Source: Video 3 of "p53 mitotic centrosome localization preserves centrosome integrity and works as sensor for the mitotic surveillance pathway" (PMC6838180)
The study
The authors examine what p53 does at centrosomes during mitosis. They compare nontransformed human cells with tumour and mouse cells, and interfere with p53 or with its centrosomal localization in several independent ways.

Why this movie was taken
It belongs to a set of time-lapse recordings following cells through mitosis after different treatments. The cells are hTERT-immortalized human dermal fibroblasts (HFs, nontransformed) transfected with siRNA against CEP131, a centriolar satellite protein tested as a factor that might recruit p53 to centrosomes. Separate movies show control siRNA and other treatments. Single greyscale panel of transmitted light, with no fluorescent marker: Methods say DIC with a 40x objective, while the video legend says phase-contrast. Cells were kept at 37 °C and 5% CO2. Images were reportedly taken every 6 min; the printed clock runs from 0 to 275 min, not an exact multiple of 6. Scale bar 10 µm.

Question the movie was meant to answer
How does a CEP131-depleted fibroblast proceed after entering mitosis, how long does it take, and what is its fate?

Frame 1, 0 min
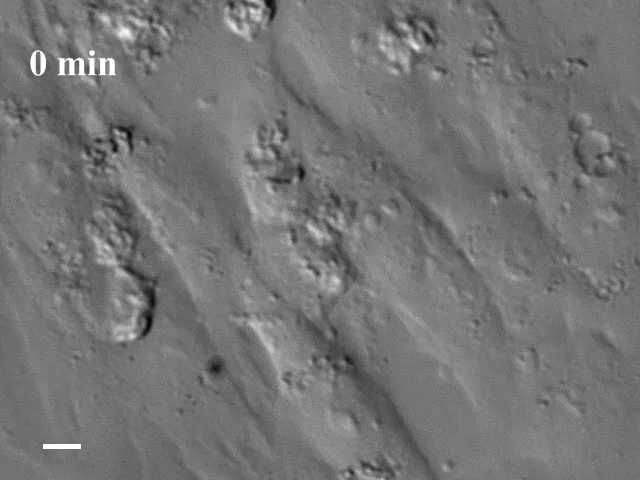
These are nontransformed human dermal fibroblasts, kept dividing by telomerase and treated with siRNA against CEP131, a protein of the centriolar satellites that surround the centrosome. At mitotic entry, such a fibroblast normally condenses its chromosomes, loosens its adhesions and rounds up under cortical tension. Its two centrosomes organize the spindle poles, and the spindle checkpoint delays anaphase until all kinetochores are attached; the cell then divides and respreads. The experiment asks whether losing CEP131, and possibly p53's route to the centrosome, changes that course, its duration or the cell's fate. CEP131 and p53 are not visible here, so only cell shape and behaviour can report on them.

Most cells now look like adherent interphase fibroblasts: they lie flat and elongated, roughly parallel, with thin margins and clusters of granules and vesicles that are probably perinuclear. The central cell carries an especially coarse set of these clusters and remains spread, with no clear chromosome plate or spindle. A compact, raised body about 15–20 µm long on the left could be a rounded mitotic cell, but also a retracting or dying one; smaller globular bodies elsewhere may be blebs or cell remnants. One frame cannot settle which cell is entering mitosis.

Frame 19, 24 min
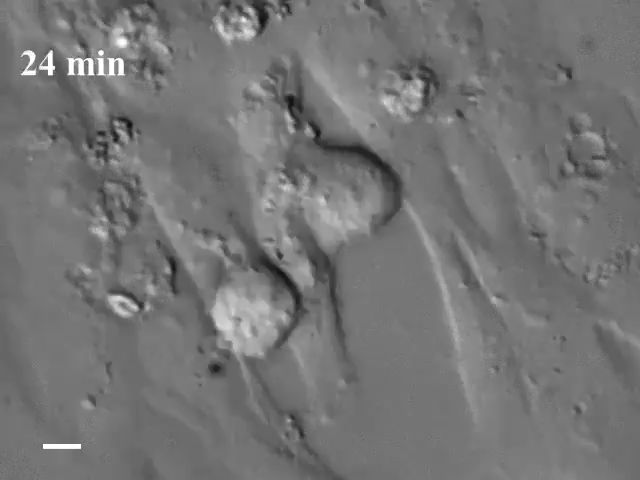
Two neighbouring fibroblasts give up their spread shape one after the other, as expected at mitotic entry, when focal adhesions disassemble and actomyosin stiffens the cortex. The central cell's free margin thickens by 6 min and has pulled in by 12 min, leaving bare substrate beside it. It then changes less, keeping a domed body still joined to its granular side. The cell below is still a long, thickening spindle shape at 12 min, but shortens into a compact body by 17 min and is nearly spherical, about 25 µm across, at 24 min. Thin strands trailing from this lower cell are probably retraction fibres, which in other cells anchor the rounded body and guide respreading. The fine line leading away from the central cell is more likely the margin of a flat neighbour, because it already lies beside the cell at 12 min as the substrate is uncovered.

Neither cell shows a clear metaphase plate, so contraction from stress or early death remains possible. Near-synchronous entry could mean they are sister cells, but that is a guess.

The compact body on the left has lost its raised profile by 17 min with no visible division, which weakens the idea that it was mitotic.

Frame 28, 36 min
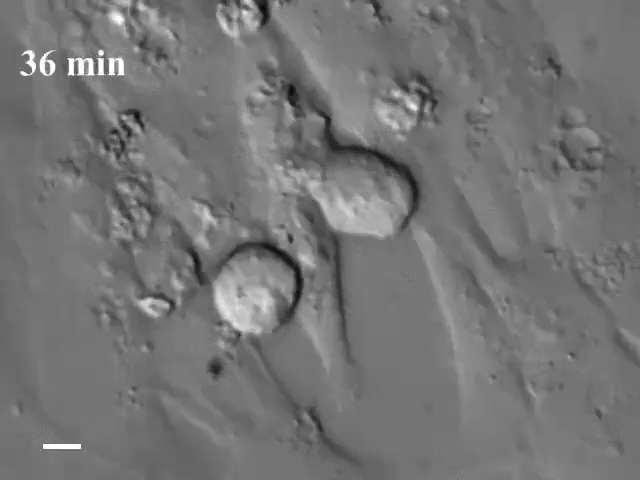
The lower fibroblast completes mitotic rounding and the central one follows more slowly, so reduced CEP131 has not prevented either from remodelling its cortex. By 29 min the lower cell has drawn in its last tapered edge to become a smooth-edged sphere about 23 µm across, and it keeps that shape to 36 min. This is what a balance between actomyosin tension and raised internal pressure would produce in prometaphase. The thin strands still running from it to the substrate fit retraction fibres.

The central cell gathers into a smooth oval by 36 min, and its junction with the granular region narrows. That region may be its own still-attached cytoplasm or a neighbour lying against it.

Both outlines stay smooth, without the vigorous blebbing typical of apoptosis, which favours mitosis over early death. Neither cell shows a convincing chromosome plate or furrow. Both are probably still assembling spindles and attaching kinetochores, though the chromosomes cannot be resolved well enough to stage them.

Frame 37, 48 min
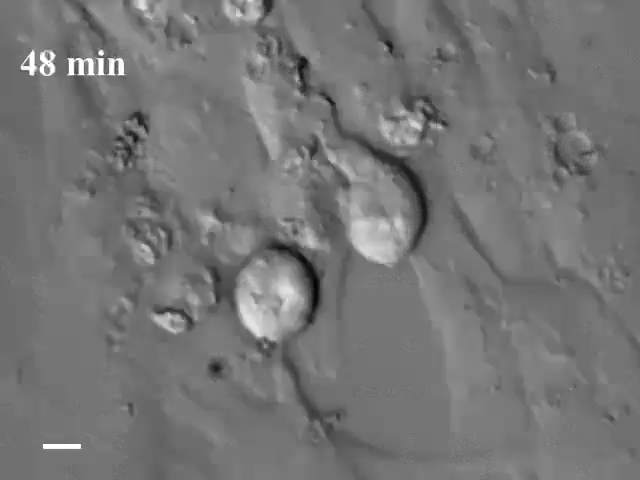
The central fibroblast continues detaching and rounding, while the lower one holds its mitotic shape without visibly entering anaphase. By 42 min the central cell has drawn away from the granular region, with a gap opening along its flank. By 48 min it is a pear-shaped body tapering into a narrow stalk, probably because cortical tension is pulling in cytoplasm while a few adhesions on that side still hold. The granular material stays behind as a flat sheet, which favours a neighbouring cell over this cell's own cytoplasm, though the stalk leaves that unsettled.

The lower cell stays smooth-edged and tethered, at most slightly oval by 48 min, with no furrow. It has now been nearly spherical for about 24 min, which is within the usual range for checkpoint-controlled chromosome attachment in normal human cells, so this is not yet evidence of a delay. Its mottled interior shows no reliable chromosome plate, partly because compression blurs this frame. Neither cell blebs vigorously, so mitosis remains likelier than apoptosis.

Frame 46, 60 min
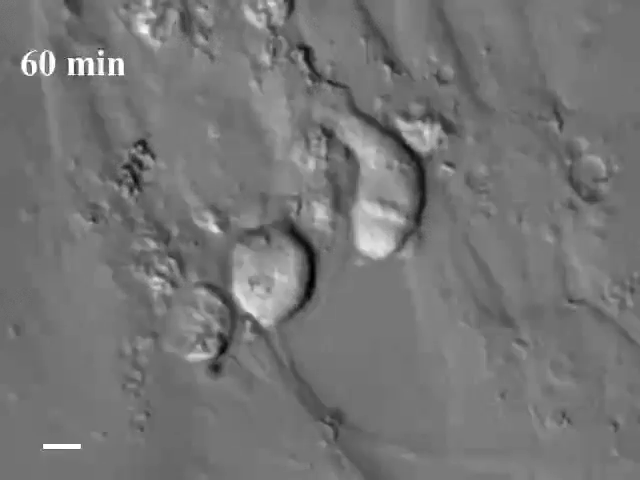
The central fibroblast becomes longer instead of completing a sphere, which corrects the earlier expectation of continued rounding. By 54 min its inner flank has drawn in, leaving a curved, sausage-like body still anchored by its stalk. Cortical tension is probably working against adhesions that have not released. A small bulge at its free end at 54 min has gone by 60 min, as expected when pressure pushes out a weak patch of cortex and actomyosin retracts it. A transverse band crosses the body near that end at 54 and 60 min. It could be an off-centre chromosome plate, but a surface fold is also possible, and no furrow is visible.

The lower fibroblast remains undivided about 36 min after becoming nearly round. Its slightly pear-shaped outline at 60 min, tapering toward its tether, probably reflects pull from retraction fibres.

The body that was compact and raised on the left at the start has been drifting toward this cell and now turns up a rounded profile about 19 µm across beside it. Having risen, flattened and risen again without dividing, it is probably a loosely attached dead cell or remnant that rolls, rather than a cell rounding for mitosis.

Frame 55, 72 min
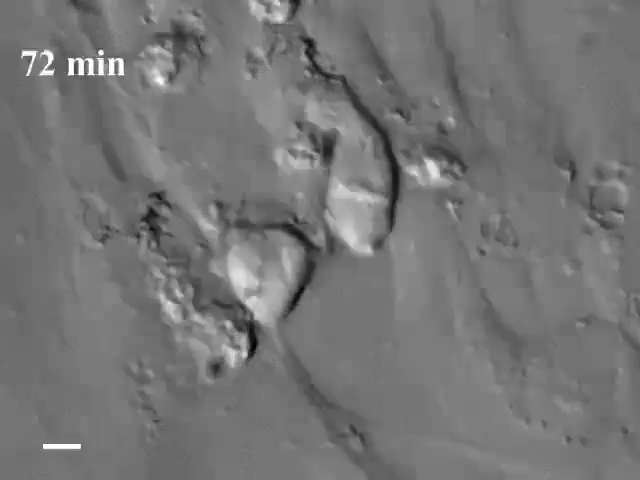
The central fibroblast remains undivided, but its transverse band now looks more like a real internal structure. The band has kept its place near the free end since 54 min while the cell straightens and shifts several micrometres toward the lower cell, and at 66 min it is a ridge with dark flecks alongside. Chromosomes held at a metaphase plate by balanced spindle forces would produce this, although a persistent surface fold is not excluded. The band neither splits nor is joined by a furrow, so there is no evidence of anaphase.

The lower fibroblast becomes more teardrop-shaped, with a broader, flatter side opposite its tether by 72 min. Uneven pull from remaining or renewed adhesions is probable. About 48 min after nearly rounding, it shows no furrow and no clear plate. In the matching control-siRNA movie, a fibroblast becomes two daughters about 30–36 min after it turns compact, so this cell is now slower than that example, perhaps because its spindle checkpoint is unsatisfied.

The loose body beside it slides against a granular patch, and by 72 min the two together look like one irregular, elongated mass. Its rounded profile was therefore transient, and nothing divides there.

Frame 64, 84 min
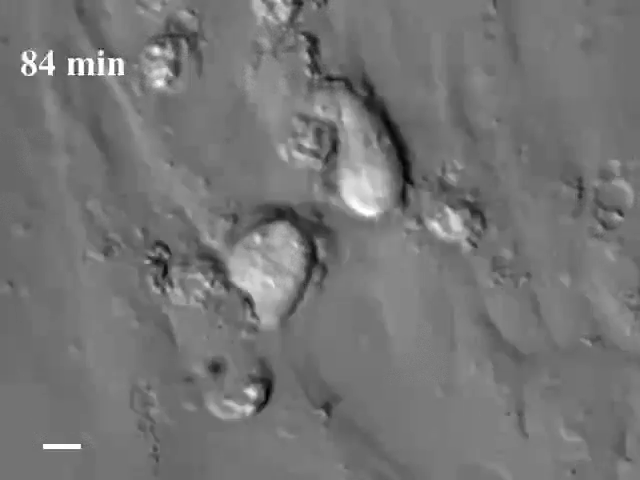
The central fibroblast loses its transverse band while contracting, either because it has left metaphase or because a surface fold has relaxed. At 77 min the band is at its sharpest, spanning the full width at the cell's broadest point. By 84 min it is gone, and the free end has pulled back about 10 µm since 72 min, leaving a smooth teardrop. Anaphase would dissolve a plate this quickly, but no paired chromosome masses or furrow appear, and cell rotation could hide the plate. A round bulge near the stalk at 77 min has largely gone by 84 min, probably a bleb drawn back by actomyosin.

The lower fibroblast loses its flat side and becomes egg-shaped, probably as adhesions there release. It remains undivided about 60 min after rounding, well past the time at which the control-siRNA fibroblast has split.

The loose rounded body, about 17 µm across, slides off the granular patch and away from the lower cell. The two were only lying against each other, so this is neither a division nor a cell breaking apart.

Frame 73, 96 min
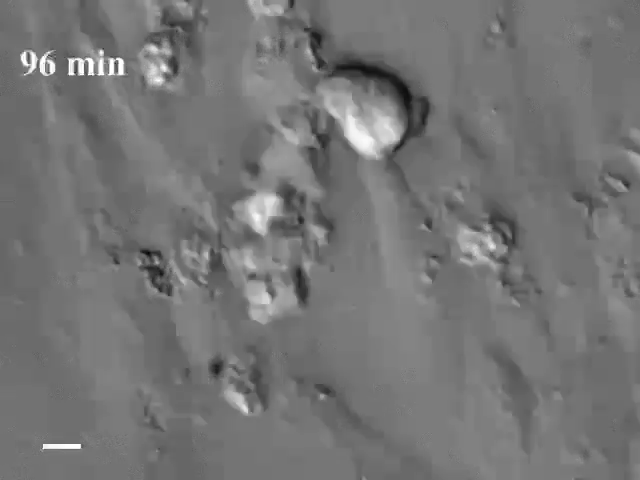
The lower fibroblast abruptly loses its mitotic sphere, about 72 min after nearly rounding, and probably dies rather than divides. At 90 min it is still one smooth oval with a small protrusion at its tethered end. By 96 min an irregular, lumpy chain replaces it, with two raised parts about 24 µm apart joined by rough, knobbed material. Cytokinesis should leave two smooth, similar daughters, as in the control-siRNA movie, where each carries a clear chromosome mass when it first appears. Violent cortical blebbing and fragmentation fit this ragged outline better, although a failed, blebbing division is not excluded. The timing, about 79 min after the cell became compact at 17 min, matches the movie's legend, which reports a cell dying about 1 h 18 min after entering mitosis.

The central fibroblast now completes much of its delayed rounding: its free end retreats about 15 µm and its stalk shortens, leaving a compact oval with a small bleb. Remaining adhesions have probably yielded to cortical tension. Rounding this late makes the lost band likelier a surface fold than a metaphase plate, correcting my earlier leaning.

The small body below collapses into a crescent, then an irregular clump, favouring a cell fragment over a daughter.

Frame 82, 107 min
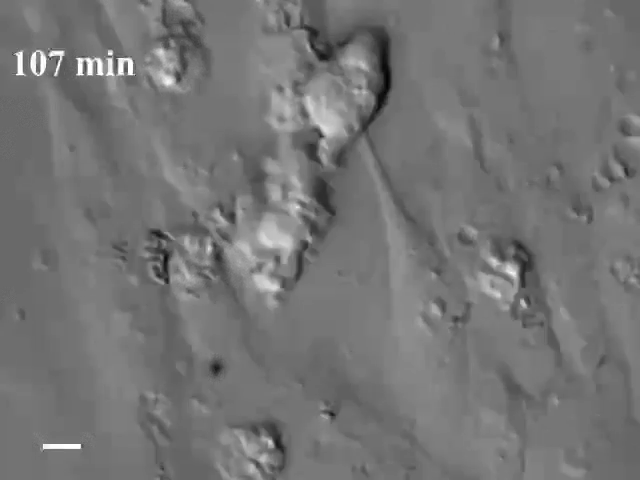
The lower fibroblast stays broken into lobes and keeps reshaping within minutes, so its cortex is still contracting. At 102 min it is a chain of swellings, including a smooth terminal lobe about 15 µm across. By 107 min that lobe no longer stands apart, and the cell is an elongated, lumpy mass narrowing at its lower end. Apoptotic blebbing fits this instability best. Daughters that bleb and respread would keep separate identities, and here no two intact daughters can be identified.

The central fibroblast now loses its smooth oval too. Its bleb has gone by 102 min as its inner side wrinkles, and by 107 min a cleft divides it into two unequal lobes. Early cytokinesis would fit, but a large bleb is likelier: no chromosome separation preceded it, and the possible plate disappeared more than 20 min ago, whereas the control-siRNA fibroblast goes from plate to two daughters within about 12 min. The tapering end of a spread neighbouring fibroblast meets its lower side and probably adheres to it.

The small body below shifts about 14 µm between 102 and 107 min, too fast for fibroblast crawling, which favours a loosely attached fragment.

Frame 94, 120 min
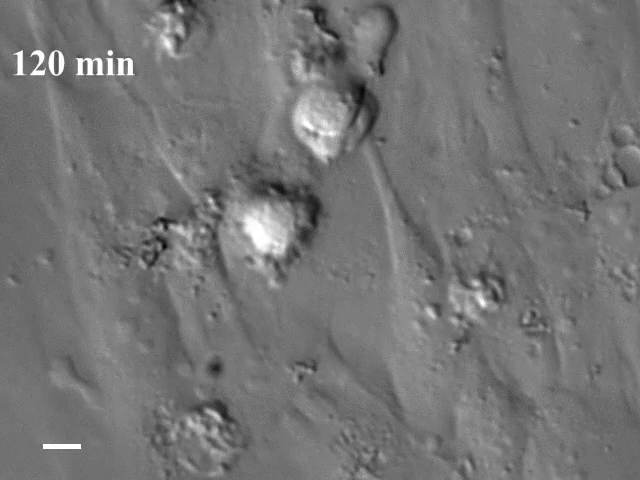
The lower fibroblast now looks still more like a dying cell. Its lobes gather back into a single mass by 114 min instead of spreading as two daughters, and by 120 min this has tightened to a compact body about 25 µm across with a ragged fringe of small knobs. Apoptotic caspases would produce this: in dying mouse fibroblasts, cleavage of ROCK1 is essential for forceful contraction and blebbing [PMC8087448]. In another DIC movie of this study, a rounded HSPA9p-expressing fibroblast that the legend reports as dying turns knobbed in the same way. Turbulent cortical activity after a failed division is not excluded.

The central fibroblast follows a similar course. Its cleft opens until a smooth lobe about 12 µm wide stands apart from a rounded body of about 17 µm, joined at 114 min only by a thin strand. A broad bleb on the inner flank at 114 min is gone by 120 min, when another bulges from the opposite flank. This unstable cortex and unequal split favour a detaching bleb or fragment over cytokinesis.

Death in or just after mitosis is therefore probable for both, but whether p53 drives it cannot be read here.

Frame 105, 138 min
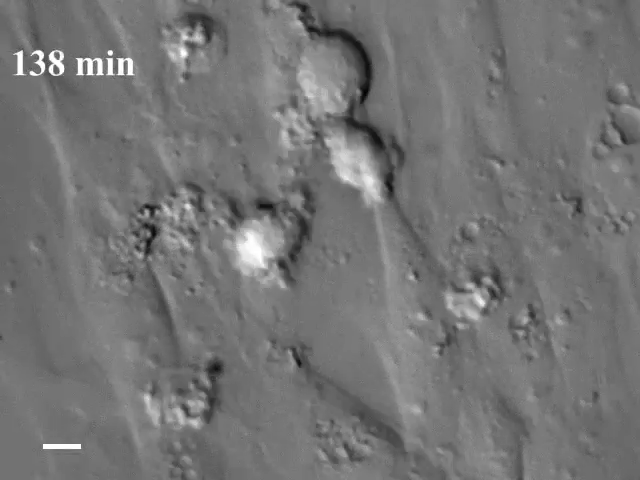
The central fibroblast's two lobes stay joined, but the smooth one swells quickly. It grows from about 12 µm wide and teardrop-shaped at 120 min to a sphere of about 15 µm at 125 min, and to roughly 20 µm by 138 min. A daughter cell cannot grow that much in 18 min, so cytoplasm pushed through the junction, or water entering across a weakened cortex, is probable. The wrinkled lobe meanwhile shifts about 14 µm toward the neighbour's tapering end that adheres to it, bulges on one flank at 131 min and becomes elongated. Blebbing death still fits best, although the lobes are now similar in size and cytokinesis with unstable cortices remains possible.

The lower fibroblast continues to contract, ending as a compact core about 15 µm across with a ragged, knobbed fringe, as apoptotic shrinkage would produce. It shows neither paired daughters nor respreading. Surrounding fibroblasts stay flat and elongated, so the collapse is not a general loss of adhesion.

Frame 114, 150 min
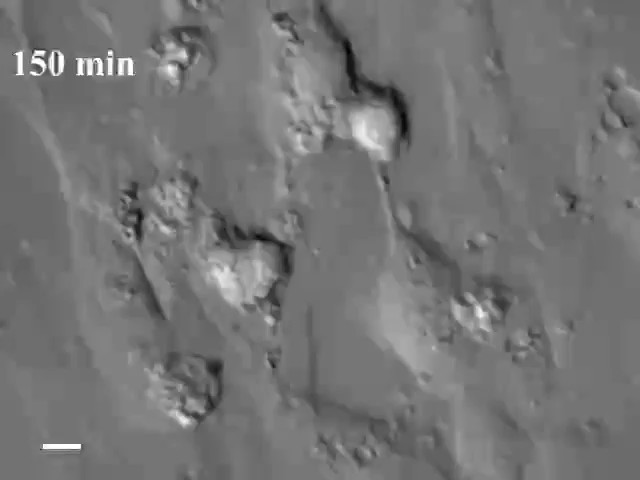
The central fibroblast's two lobes now take separate courses. By 143 min the smooth lobe has lost its domed profile, and by 150 min it is low, with a long, nearly straight free margin aligned with neighbouring fibroblasts. A swollen bleb emptying or collapsing would flatten like this, and so would a daughter respreading as its cortical tension falls, but no nucleus or spreading margin identifies it as a cell. The other lobe is drawn out along the neighbour's tapering end at 143 min, then recoils about 9 µm to a compact body some 15 µm wide, still tethered, so actomyosin tension remains high there. In the control-siRNA movie the two daughters begin to flatten together within about 12 min. Such unequal fates therefore do not establish that the cleft at 107 min was a cytokinetic furrow; blebbing death remains at least as likely.

The lower fibroblast stays contracted. Its raised core broadens by 150 min and loses some of its knobs, while its whole outline, fringe included, remains about 25–30 µm. This probably reflects the core slumping or shifting under continued contraction, because no lamella spreads and no daughters separate.

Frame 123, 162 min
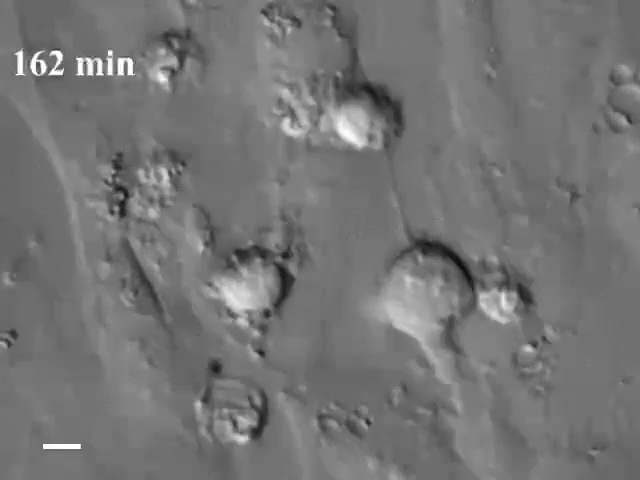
A third fibroblast, the spread neighbour whose tapering end reaches the central cell, now rounds up quickly, probably entering mitosis. Still low and elongated at 150 min, it is domed by 155 min and by 162 min a body about 23 µm across with one broad tail, as cortical contraction would produce while a few adhesions hold. It matches the size of the earlier rounded cell and shows no vigorous blebbing, but stress contraction is not excluded.

As its cytoplasm withdraws, its tapering end is drawn out into a thin, straight strand that still joins the central cell's compact lobe, as a retraction fibre would. That lobe wrinkles at 155 min, then gains a low apron by 162 min, perhaps the start of respreading. The smooth lobe's raised margin fades to a thin line, which fits continued flattening but also bleb collapse.

The lower fibroblast tightens again to about 20 µm, with knobs beside it. Sustained cortical contraction without respreading keeps apoptosis the better reading.

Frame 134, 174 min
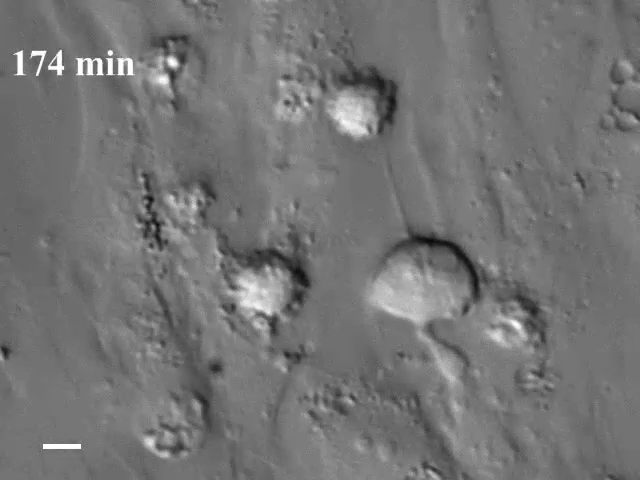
The third fibroblast continues what is probably mitotic rounding. Its tail is drawn down to a narrow stalk by 167 min, and its body broadens from about 23 to 29 µm across that axis, giving a smooth, half-domed outline by 174 min. Cortical contraction gathering in the tail's cytoplasm would produce this, with residual adhesions probably keeping the body from becoming a sphere. It shows no reliable chromosome plate or furrow, so prometaphase is only a guess.

The central cell's compact lobe loses its low apron by 167 min and stays about 17 µm across with a knobbed edge, so the apron was not the start of lasting respreading. Its smooth partner's margin can no longer be traced, which fits either full flattening or bleb collapse.

The lower fibroblast remains about 21 µm across with a knobbed fringe, nearly 80 min after losing its mitotic outline. Daughters normally begin flattening within that time, so sustained actomyosin blebbing again favours death, although an abnormal mitotic exit remains possible.

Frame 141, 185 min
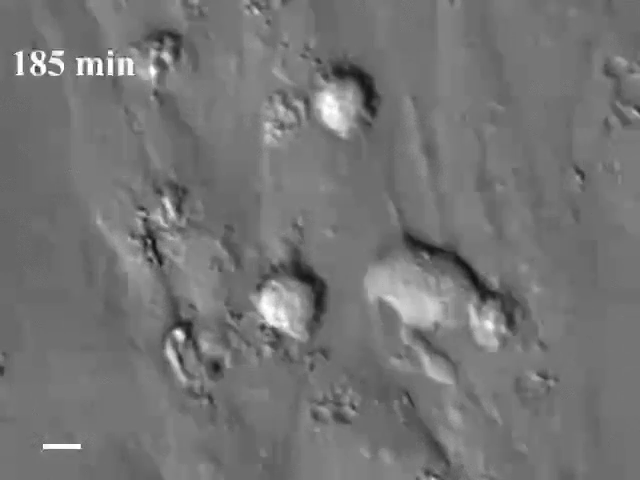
The third fibroblast abruptly gives up its domed shape, only about 20 min after rounding. At 180 min it is still a smooth body about 28 µm across, slightly pointed on its free side. By 185 min it is lower and drawn out obliquely to about 33 µm, with a notched lower margin, and it touches the small granular body beside it. Anaphase elongation could reshape a cell this fast, but no separated chromosomes or furrow can be seen. Cortical contraction against uneven adhesions, or the start of blebbing, is equally possible, so its mitotic identity is still unproven. Its strand toward the central cell's compact lobe remains continuous and straight at both times, so this attachment keeps holding while the body reshapes, and its pull may contribute to the oblique elongation.

The lower fibroblast contracts to about 18 µm and shifts some 6 µm, losing part of its knobbed fringe. Like the compact lobe, it has not respread, so death remains likelier than recovery.

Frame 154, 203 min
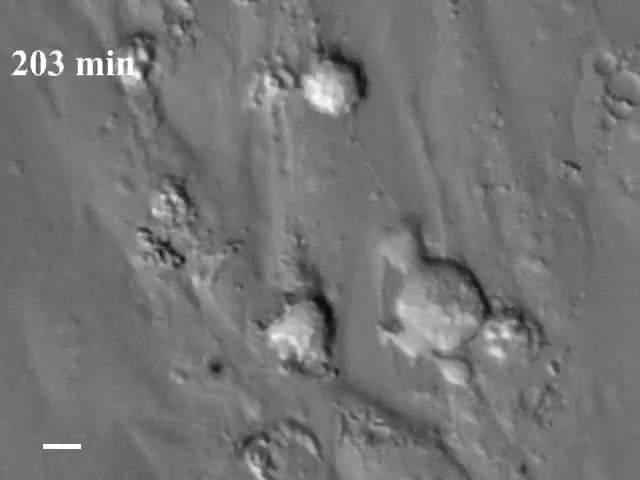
The third fibroblast gathers most of its cytoplasm back into a rounded body instead of dividing, so its elongation at 185 min was probably contraction against uneven adhesions. By 192 min it draws toward its strand and leaves an arm along its free side. By 203 min the main body is about 24 µm across, and a notch sets off a roughly 10 µm lobe at the strand end. With no visible chromosome separation, this unequal neck fits an adherent remnant or bleb better than cytokinesis. The strand to the central cell's compact lobe is plainly continuous at 192 min; by 203 min it is thinner and fainter but still traceable, probably as its cytoplasm drains into the body.

The compact lobe stays about 16 µm across. The lower fibroblast moves roughly 8 µm and becomes ragged, with renewed knobs at its lower end. Neither respreads, so prolonged cortical contraction and probable death remain the best reading.

The crescent-shaped body vanishes by 198 min as a rounded one appears some 35 µm away, possibly the same detached fragment drifting.

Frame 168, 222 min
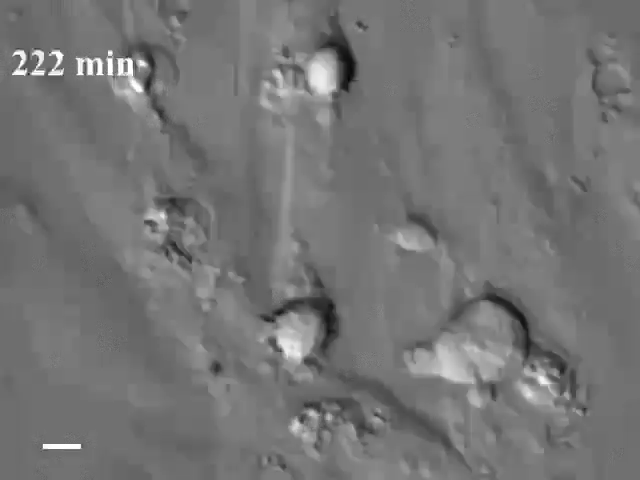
The third fibroblast pulls away from the lobe at its strand end, so the neck between them is probably a stretched remnant of cytoplasm rather than a cytokinetic furrow. By 210 min the neck has narrowed to a thin bridge, and by 216 min to a thread. The lobe, about 12 µm long, stays nearly in place, as adhesions holding it would predict, while the main body moves roughly 15 µm away. The small granular body touching its outer side moves with it, so the two may be attached. Very unequal division is not excluded.

The main body does not round up. It is angular with a straight inner edge at 216 min, then domed with a blunt arm by 222 min, which fits cortical contraction against uneven adhesions and gives no evidence of anaphase. A fine strand still runs from its lobe to the central cell's compact lobe at 216 min.

The compact lobe and the lower fibroblast stay rounded without respreading, over two hours after the lower cell lost its mitotic outline. Death remains likelier than recovery. Their smoother surfaces at 222 min may only reflect compression.

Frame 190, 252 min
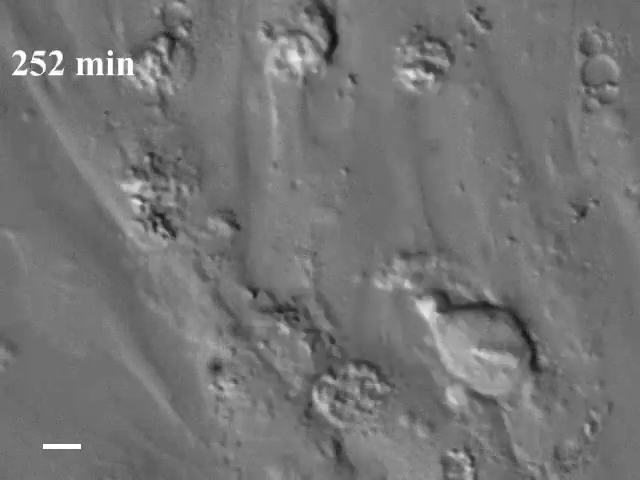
The lower fibroblast finally loses height and leaves only granular material, as a dead cell would when its contracted remains fall apart. It is still domed at 228 min, sinks by 234 and has lost most of its relief by 240, leaving a low, granular patch with dark specks among its neighbours by 252. No lamella spreads from it and no paired daughters or nuclei appear, so respreading after a late mitotic exit is less likely.

The central cell's compact lobe does not flatten in the same way. From 228 min its smooth crown becomes granular and merges with the granular cluster beside it, but the joint mass keeps a steep margin at 252 min, when it has begun moving away. Loss of cortical integrity and loosening of the remains is the likelier explanation. The third cell's strand-end lobe flattens into a granular patch.

The third fibroblast stays raised. From about 234 min a bright ridge, some 12–13 µm long, crosses it and persists to 252 min. An edge-on metaphase plate would fit, yet a membrane fold is possible and no furrow forms.

The granular body beside it leaves by 240 min. A similar body appears farther off and shifts about 35 µm in 5 min, so it was probably a loose fragment rather than firmly attached.

